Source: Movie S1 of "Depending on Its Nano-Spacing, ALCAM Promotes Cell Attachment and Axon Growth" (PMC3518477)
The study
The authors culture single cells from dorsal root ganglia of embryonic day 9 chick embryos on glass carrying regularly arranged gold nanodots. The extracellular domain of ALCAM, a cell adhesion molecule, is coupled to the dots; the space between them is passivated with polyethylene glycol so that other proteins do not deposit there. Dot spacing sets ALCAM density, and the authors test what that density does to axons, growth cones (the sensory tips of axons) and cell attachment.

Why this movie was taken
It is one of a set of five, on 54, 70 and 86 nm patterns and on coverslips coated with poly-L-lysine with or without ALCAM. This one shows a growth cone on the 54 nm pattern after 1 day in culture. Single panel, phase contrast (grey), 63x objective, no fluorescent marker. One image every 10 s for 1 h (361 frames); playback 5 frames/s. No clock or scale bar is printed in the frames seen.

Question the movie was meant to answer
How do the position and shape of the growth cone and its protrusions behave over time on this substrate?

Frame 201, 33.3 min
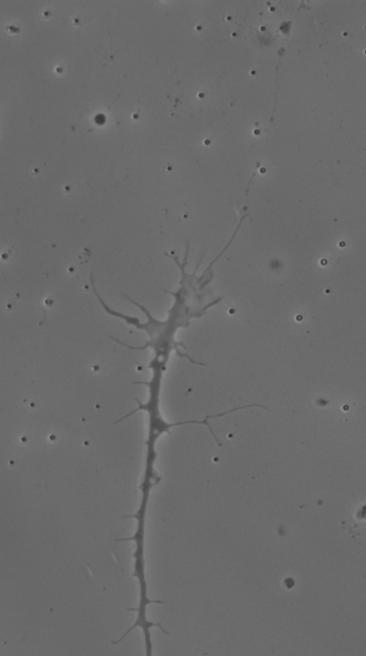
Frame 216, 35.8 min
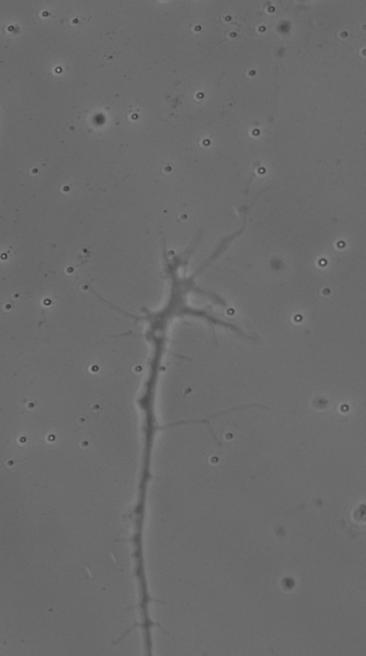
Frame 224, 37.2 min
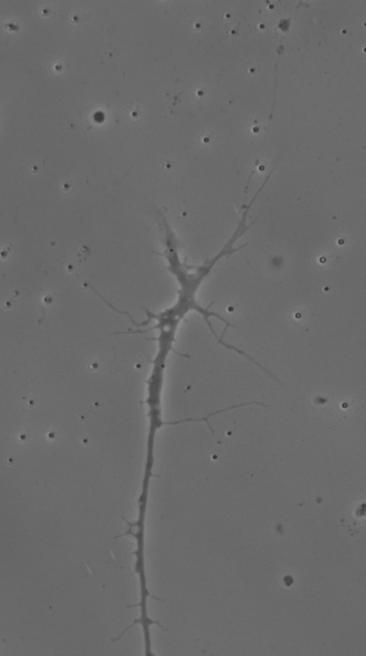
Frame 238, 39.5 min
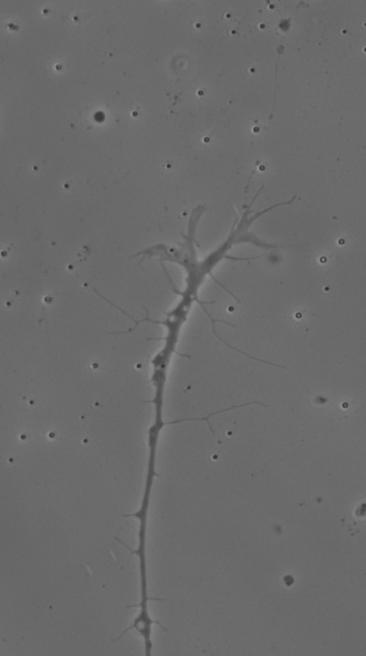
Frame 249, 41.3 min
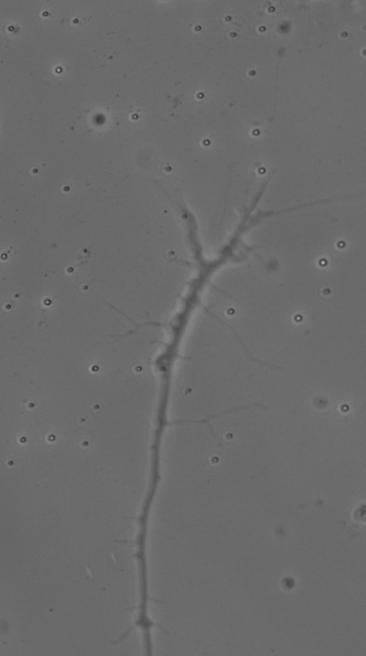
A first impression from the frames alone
The growth cone reaches a pre-existing beaded trail, then turns onto it. Seen: a faint beaded line is on the glass in the first frames, well before any process is seen near it. The course bends right. At 33.3 min a long filopodium reaches the line's near end. From about 52.5 min leading filopodia run along it, and at 56.5 to 60 min the thick leading arm lies on or beside it. The course thus bends toward the line's near end and then turns to run alongside it. Inference: the line may be residue of an earlier neurite or cell (membrane, retraction fibre, matrix) that guides the axon. If so, path and persistence on this nanopattern are partly set by something other than ALCAM spacing. With one cell, coincidence is possible.

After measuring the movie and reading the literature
Growth cone grips and partly follows old trail
In one filmed nerve cell, the growth cone touched the end of a faint beaded line already on the glass, grew to it, ran off to one side for about eight minutes, and then put out a leading arm that lay along the far part of the line; whether the line caused this was not tested.

Growth cones steer by keeping some filopodia and arms and losing others. Did a faint line on the glass influence that choice? The causal test is missing and cannot be run here: this is one cell, one line, in 1 of 5 movies. The other four show no comparable line in sampled frames, and their growth cones also bend and fork.

The line is real and pre-exists. Early medians show two thin beaded stretches with a gap between and a blob at the far end. Mean contrast alone does not separate the upper stretch from every shifted control; its continuous shape does. The blob becomes compact at about frames 66-96 with no process near. That suggests soft, probably cell-derived material, but nothing here identifies it.

Two contacts are seen. At frame 199 the end of a moving filopodium is kinked toward the near bead, and over the next frames it ends there. The growth cone advances along that arm. But the arm then passes the bead to the right and is not laid along the lower stretch. From about frame 263 to 313 the main arm runs 30-50 pixels left of the upper stretch. At frame 315 another filopodium lies on the upper stretch, ends near the next bead for about 3 min, passes it, thickens, and leaves the field along the line. So alignment occurs on 1 of 2 stretches, and the axon shaft has not taken the upper line by the last frame.

Coverage of the upper stretch rises from 0.08 (frames 241-290) to 0.54 (315-336) and 0.75 (337-361). The median distance is 2.9 pixels, but the fit loosens to about 4.5 pixels near the end. Displaced copies reach the same coverage in 0.6% of 362 rotated or mirrored placements and 1.2% of 3,997 random ones. These placements overlap, and the window was chosen after seeing the result.

I put a real bias in this cell at about 0.5. Coincidence is the main rival at about 0.35. Sticky debris in general is open, because my test of it failed.

The source paper, as far as I read it, does not report the line. It treats ALCAM as the only substrate molecule offered, so visible residue is a modest caveat for this cell; the averages are untested. The nearest opened result is cancer cells following fibroblast membrane tracks; growth cones tracking living axons are also known. Only the setting is new. Staining the line and scoring turns at many lines would decide.

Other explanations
(a) Coincidence of a forking growth cone heading up-right anyway: about 0.35. For: one cell; alignment on 1 of 2 stretches; excursion; bends and forks without lines in the other movies. Against: few displaced curves are covered as well; sudden kink at the bead.
(b) Any debris holds filopodia and the line is nothing special: about 0.35, not exclusive with the main reading. For: a left filopodium runs through a dot at (230,104), f293-329. My dot test gave 0.46 at dots against 0.22 beside them, but focus halos spoiled it; it is neither support nor refutation.
(c) Scratch or coating defect: about 0.15. For: short bright marks beside the near bead and at lower left; a defect could also explain both line and adhesion. Against: beaded form and the blob's change of shape.
(d) Overlay artefact, line in another plane: about 0.05. Against: it blurs and sharpens with nearby debris and stays in register; coverage before arrival is only 0.05-0.08.

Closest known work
Nearest opened: PMC10431708: fibroblasts leave substrate-anchored membrane tubules, sometimes pearled; cancer cells adhere to and follow them. Same: thin cell-free trail met by a later cell. Different: non-neuronal follower, origin and statistics shown. 
PMC5855093 (opened): retinal growth cones meeting living axons cross, track with repeated filopodial contacts, or fasciculate. Same: filopodial contact, then tracking at a distance or joining. Different: living axon.
PMC8257581 (opened): epithelial cells' fibronectin/laminin footprints steer later paths. Different: cell type, no visible fibre.
PMC3012734 (not opened, abstract): neurites align to fabricated nanoscale lines, filopodia as sensors.
Left as new: only the setting, one DRG growth cone meeting apparent residue on a PEG-passivated ALCAM nanopattern. Nine searches found no such report, but the search covers open titles and abstracts only.

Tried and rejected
Dot-contact enrichment: distant dots that no process reached also scored high, so focus halos drive it; discarded. Automatic neck tracking crashed and then locked on to debris; no turning angles are claimed. Near-bead displacement of about 2 px from f213 is confounded by the overlapping filopodium; no pulling is claimed. Coverage of the lower stretch was not tested against a null, because the broad growth cone covers that area. No micrometre conversion, for lack of a scale.

